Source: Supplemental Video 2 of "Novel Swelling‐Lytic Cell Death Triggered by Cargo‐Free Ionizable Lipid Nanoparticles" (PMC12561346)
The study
The authors add lipid nanoparticles carrying no cargo, made with the ionizable phospholipid IP9 (called ipLNP), to several cultured cell lines and examine how the cells respond.

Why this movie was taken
It is one of three time-lapse recordings, each of a different cell line; the text assigns Video 2 to 4T1 mouse breast tumor cells. Cells were seeded in a 96-well plate overnight, then ipLNP (IP9 5 µg/mL) and SYTOX Green were added together. Single panel: bright field (grey) overlaid with the green fluorescence channel. SYTOX Green is a cell-impermeable DNA dye that stains cells whose plasma membrane is compromised. Images were taken every 10 min on an Operetta CLS high-content imager at 37 °C and 5% CO2. The printed clock runs from 0 h 0 min to 16 h 30 min in the usable frames. No scale bar is visible in the frames shown. No untreated cells are shown alongside.

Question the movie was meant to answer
Do the shape, attachment and plasma membrane integrity of the cells change after ipLNP is added, and if so, how and when?

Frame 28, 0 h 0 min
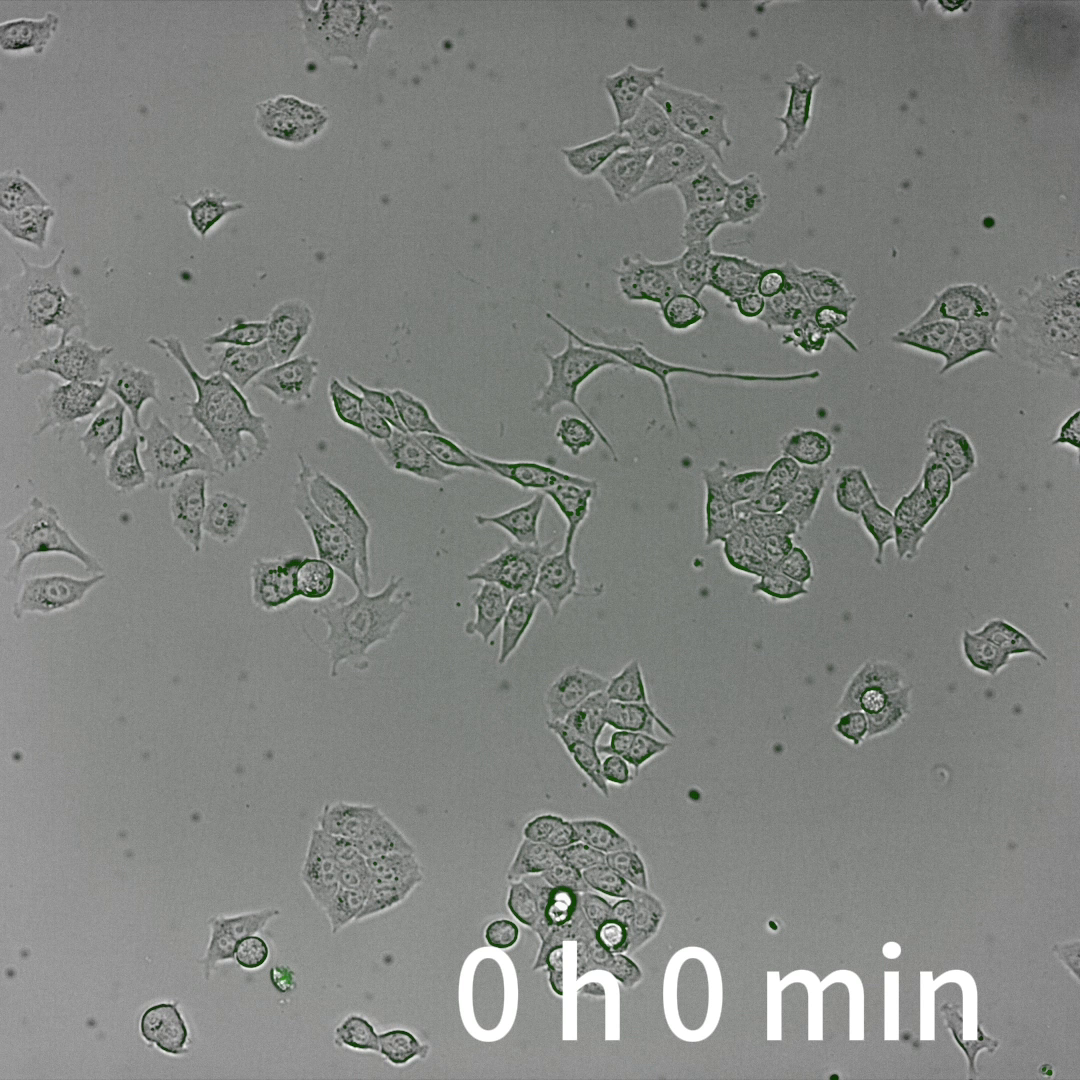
These 4T1 mouse breast tumor cells are epithelial cells that hold their spread shape by gripping the well through integrin adhesions, pulling on them with actomyosin, and joining neighbours through cell-cell contacts. Their intact plasma membrane keeps ions balanced and excludes SYTOX Green, which can light up DNA only once that barrier fails. The experiment asks whether empty ipLNP disturbs any of this. In other work, ionizable lipids are typically taken up by endocytosis, gain charge in acidic endosomes and can destabilise those membranes; whether the plasma membrane suffers here is what the dye will report.

At time zero the culture is mostly healthy and subconfluent. Cells lie flat in compact islands with close borders, or singly with spikes and long protrusions, and many show clear nuclei with nucleoli. This mix of cohesive and elongated cells is the untreated baseline, since the particles have only just been added. A few rounded, refractile cells sit on or beside islands; they could be in mitosis, poorly attached or already dying. No nuclei in the spread cells are clearly SYTOX-positive: the faint signal tracing dark edges and debris is probably an overlay effect, while one small speckled body near the lower-left cells may be a pre-existing dead fragment.

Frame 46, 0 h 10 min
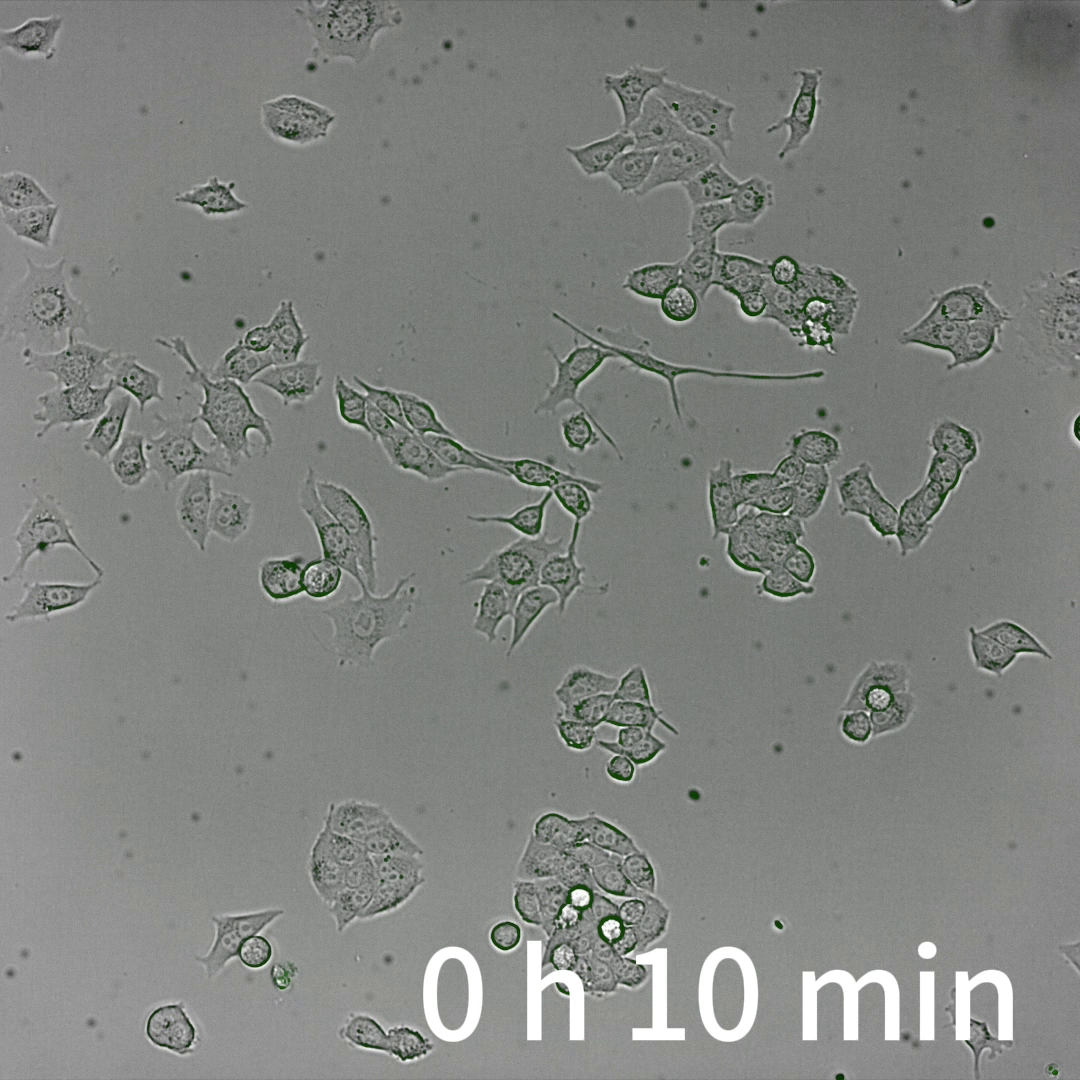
A minority of the cells are pulling in their edges within the first ten minutes, while most islands keep their spread shape and contacts. In the small central island, the cell that tapered to a long tail has retracted it into a compact body, and a neighbour now sits as a rounder cell at the island's edge. A few others also tighten, including the cell beside the large rounded one left of centre, and one cell of the pair near the bottom now has a knobbly, possibly blebbing outline.

Shape loss this fast suggests actomyosin tension outpacing adhesion at the trailing or weakest edges. It could be an early ipLNP effect, but ordinary tail retraction, entry into mitosis or disturbance from adding reagents would look similar, and there are no untreated cells to compare.

No spread or newly rounded cell shows clear nuclear SYTOX Green, so these shape changes occur without detectable plasma membrane failure.

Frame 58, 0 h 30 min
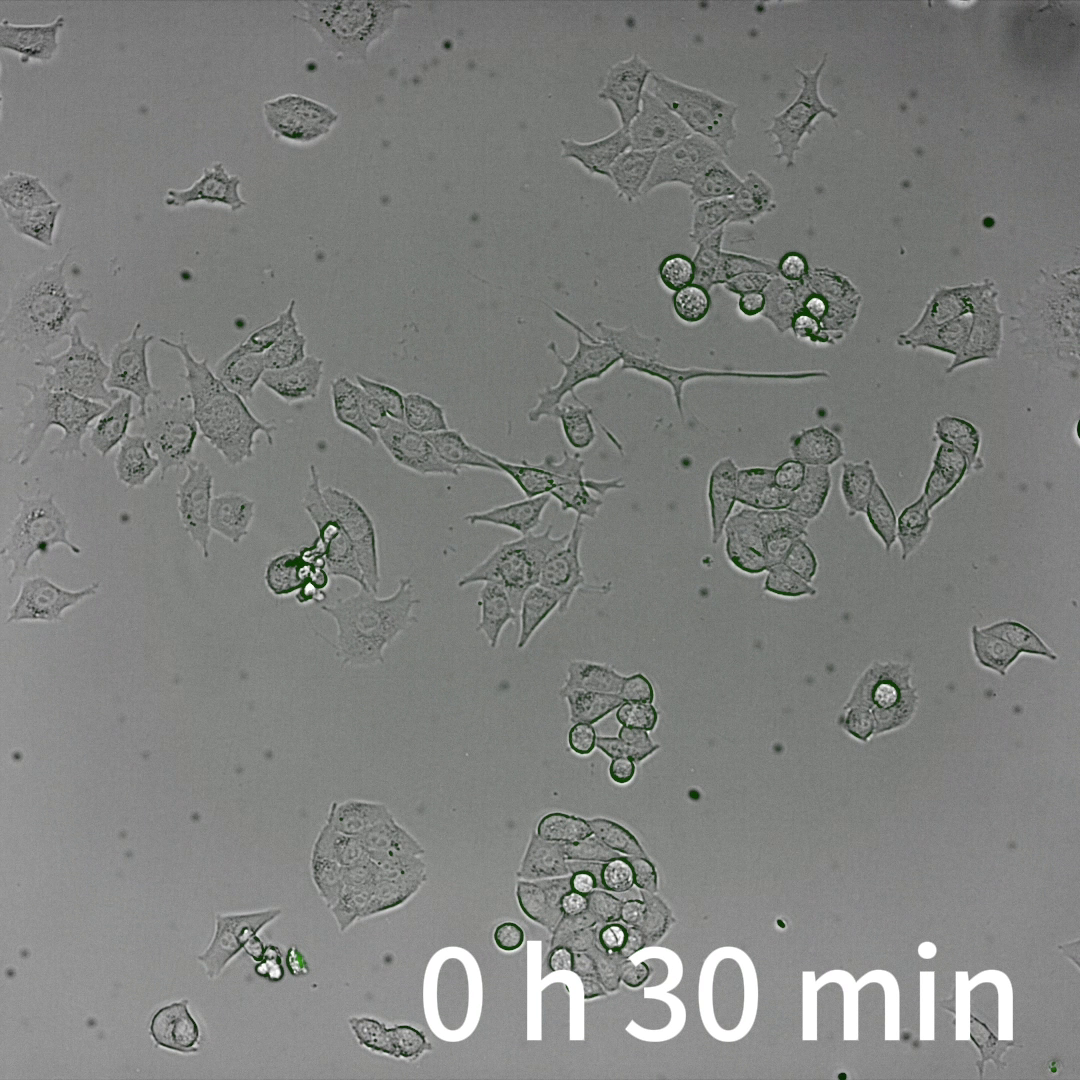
Two cells that were already round at the start are reshaping violently, and the pattern fits division with strong cortical blebbing at least as well as apoptosis. The round cell beside the lower-left spread cell is oval at 20 min and a short chain of knobbly lobes by 30 min; the refractile cell left of centre is stretched and lobed by 20 min and a cluster of rounded bodies by 30 min. In other dividing cells, blebs form mainly at the poles in anaphase as the furrow closes (PMC8065111). Caspase-activated ROCK drives similar blebbing in apoptosis while the membrane stays sealed, so shape alone cannot decide. Neither cluster shows clear nuclear SYTOX Green. The adjacent speckled body was stained from the start and only fluctuates, consistent with a leaky dead remnant.

Other cells round up intact: one at the end of the upper island, one in the large lower island, and several in the small central island, where a gap opens. Mitosis could explain the first two.

Many cells meanwhile hold or extend protrusions, including several on the left and in the central chain. The knobbly cell near the bottom has largely smoothed, so its suspected blebbing was transient; some early tightening was evidently reversible.

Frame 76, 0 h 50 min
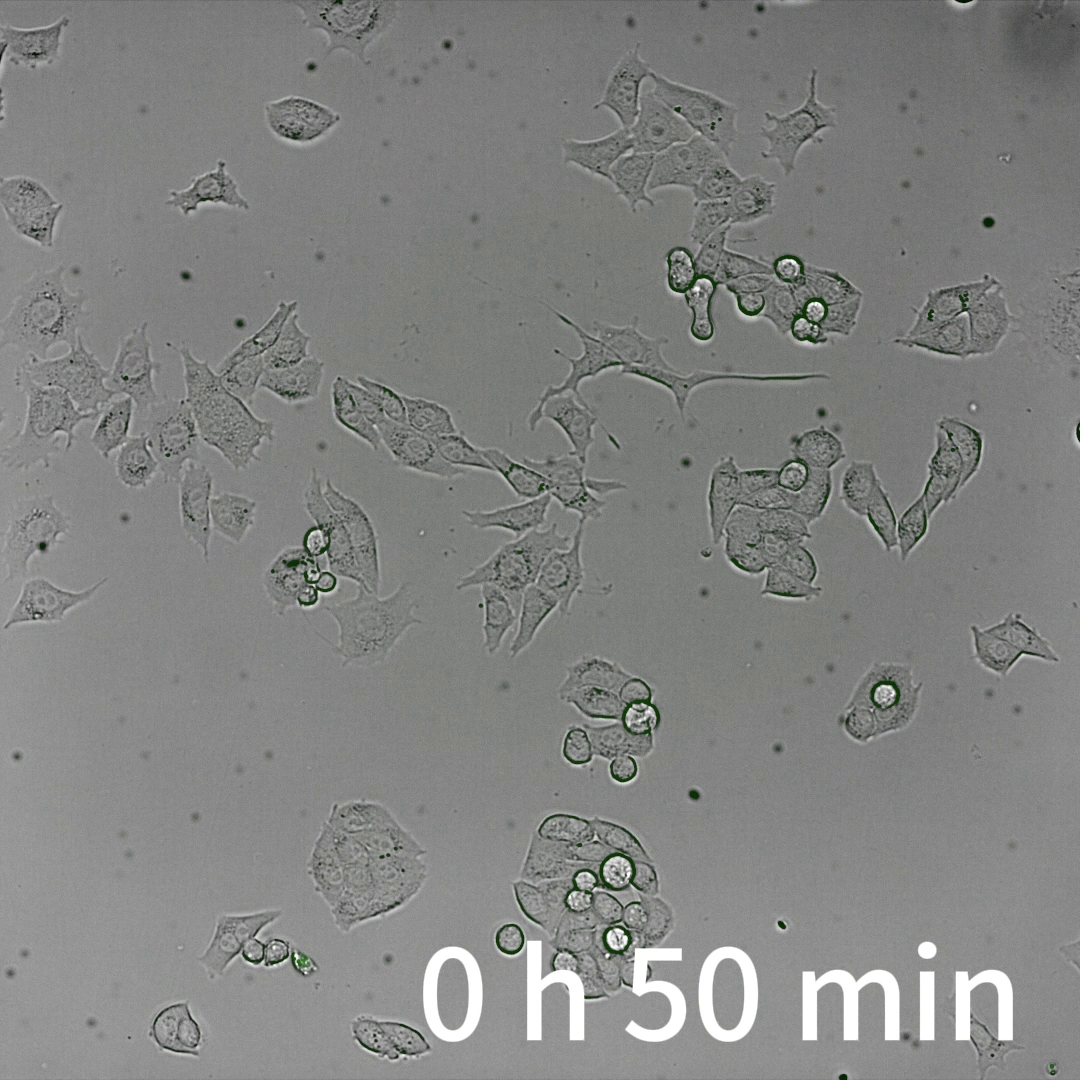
Division and respreading now dominate the visible changes. The two round cells at the end of the upper island stay spherical until 40 min. By 50 min one is dumbbell-shaped and the other oval with a slight waist, as expected when an actomyosin ring pinches the cell in cytokinesis. That supports mitosis as the cause of this rounding and shows that cells can still divide in the first hour after ipLNP.

The two blebbing cells now also look more like division than apoptosis: the lower-left lobes have settled into two smooth, similar bodies, probably daughters, and the left-of-centre cluster into fewer, rounder ones. Swollen apoptotic bodies remain possible.

The large rounded cell beside that cluster flattens, as does one below the branched central cells, so adhesion is being rebuilt. In the small central island, one cell becomes rounder and more refractile, perhaps entering mitosis, while another below it lies flatter. SYTOX Green still marks only the old speckled remnant clearly.

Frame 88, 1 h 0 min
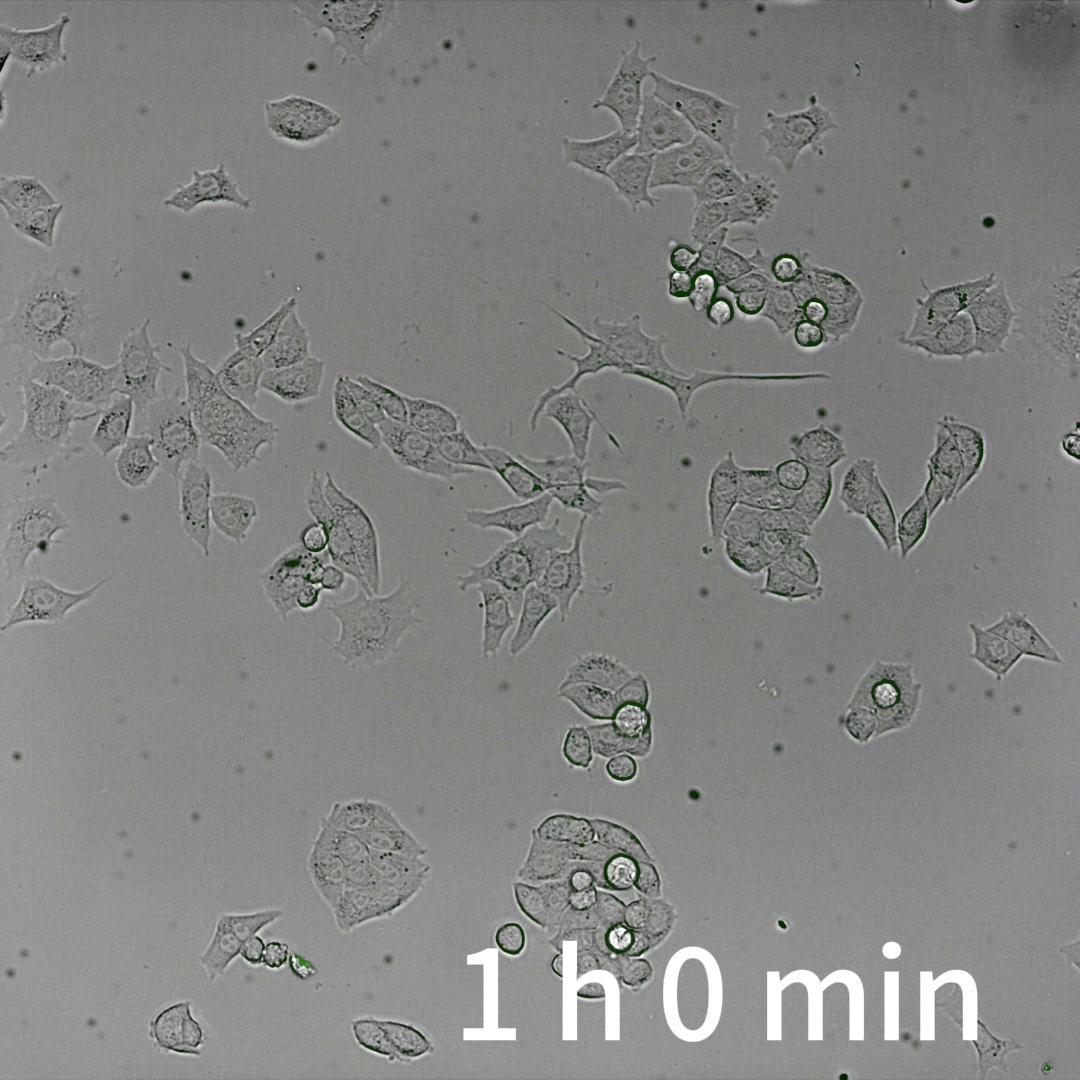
The two mitotic cells at the end of the upper island have each split into two rounded daughters, replacing the dumbbell and the waisted oval. Actomyosin ring constriction has evidently gone far enough to separate the cell bodies, although thin midbody bridges could remain unseen. This confirms that both were dividing, and that cytokinesis can proceed an hour after ipLNP addition.

In the large lower island, a touching pair of small round cells, which came from a two-lobed body at time zero, becomes less refractile, so they are probably daughters re-adhering and flattening. Some bodies in the left-of-centre cluster also lose refractility, which favours daughters over apoptotic bodies, but one of the lower-left pair is knobbly again, so its fate stays open.

The spiky cell beside the upper island withdraws its long protrusion and becomes more compact, so retraction continues locally while most islands hold. Clear SYTOX Green remains limited to the old remnant: no plasma membrane failure is evident in the dividing or retracting cells.

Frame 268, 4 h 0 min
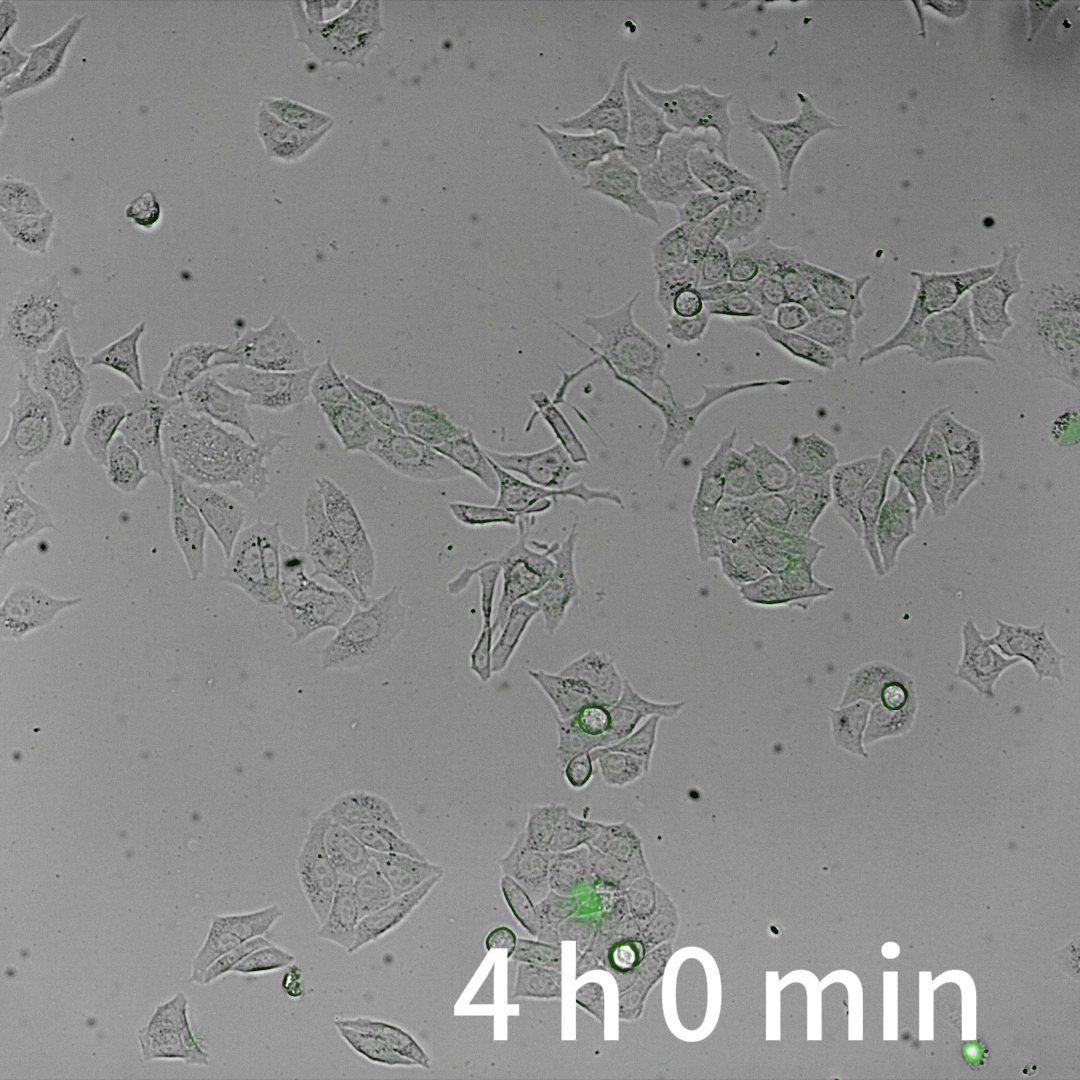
Plasma membrane failure now strikes individual 4T1 cells, while most of the culture stays spread. The first comes at 2 h: in the large lower island, a cell that has stayed round and refractile since 30 min without dividing collapses into granular debris, and a blurred SYTOX Green signal appears beside it and persists. The cell near the lower-right edge narrows by 3 h, compacts by 3 h 20 min and is clearly stained by 3 h 40 min, so it contracts before leaking. A cell at the right edge keeps a pointed outline until 3 h 50 min yet is rounded and stained at 4 h, so long contraction is not required.

The isolated spiky cell on the upper left collapses into a blebbed body between 3 h 30 and 3 h 40 min, still without clear dye. Several central cells thin into narrow rods and strands. ipLNP could cause these losses, but sporadic death remains possible. Faint speckle over the right-hand central cluster strengthens slowly from about 3 h; its source is unclear.

The lower-left pair and the left-of-centre bodies have flattened into spread cells, so both were almost certainly divisions, and most upper-island daughters have respread. Division can also fail: a cell of the small central island splits at 1 h 40 min, but its two round daughters apparently merge into one larger body by 4 h, as if cytokinesis regressed.

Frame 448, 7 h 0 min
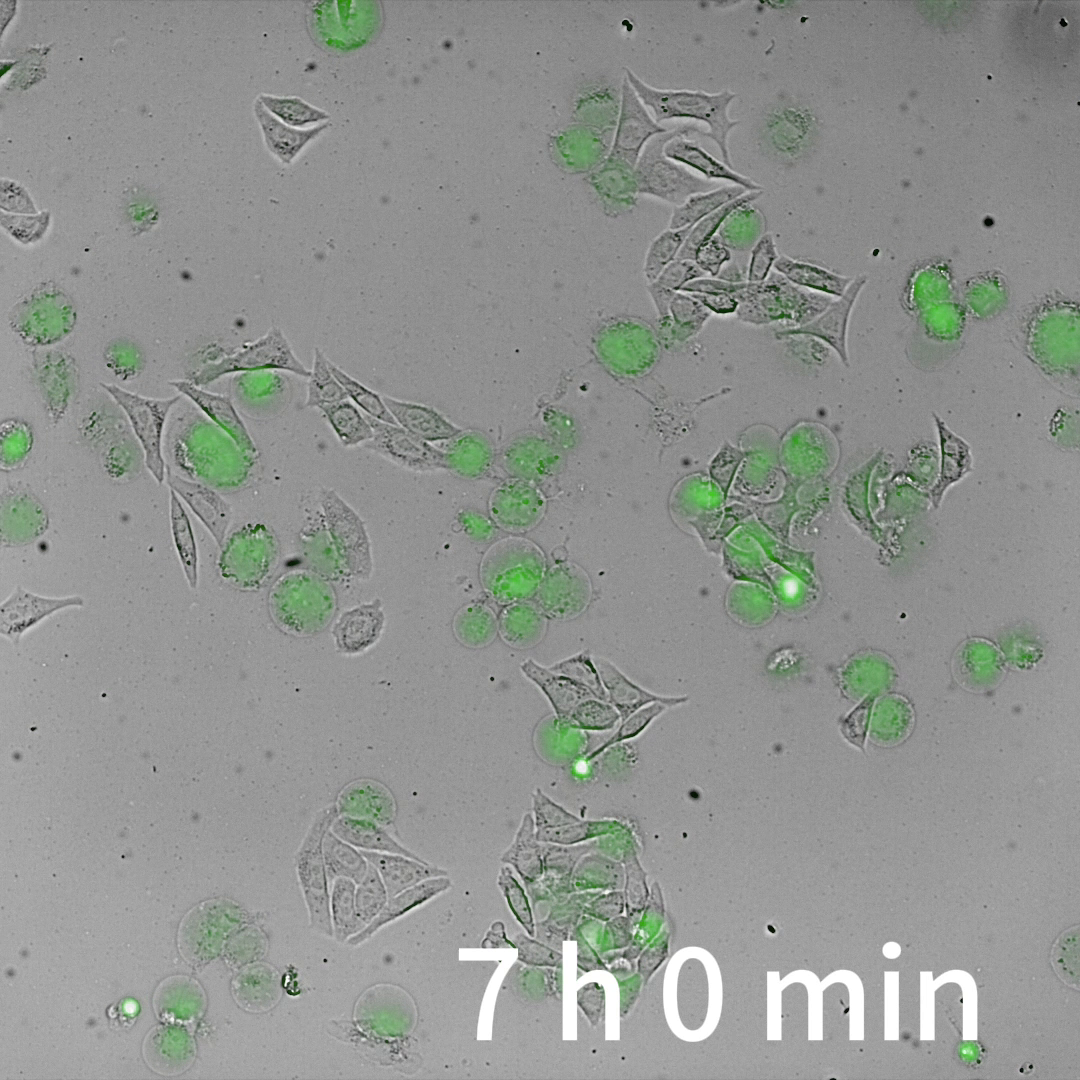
Plasma membrane failure spreads from isolated cells to much of the culture, mostly as lytic, swelling death. The wave starts early in this interval: the collapsed upper-left cell stains at 4 h 10 min, half an hour after it lost its shape, several cells of the central group by 4 h 30 to 4 h 40 min, and cells of the upper island balloon at 5 h 10 min. SYTOX Green-positive area rises about fivefold from 5 to 7 h.

Swelling often shows one frame before the dye. A flat daughter at the lower left is ballooned but dark at 4 h 50 min and stained at 5 h; a cell at the lower edge of the small central island is round and dark at 6 h 30 min and stained ten minutes later. Ions and water therefore probably cross the membrane before holes admit enough dye to see. Gasdermin pores work in this order in other cells, ion flux and swelling before final rupture (PMC12547243), and ferroptotic cells also balloon first (PMC10987646); direct lipid damage is possible too, and the dye cannot distinguish them.

A few cells instead become compact and intensely stained, probably keeping their DNA condensed; one in the small central island had been round for two hours before leaking at about 5 h 50 min.

Survivors in most islands exclude the dye but look narrower, perhaps contracting or losing neighbours. Sporadic death now seems insufficient, favouring an ipLNP effect, though untreated cells are still needed.

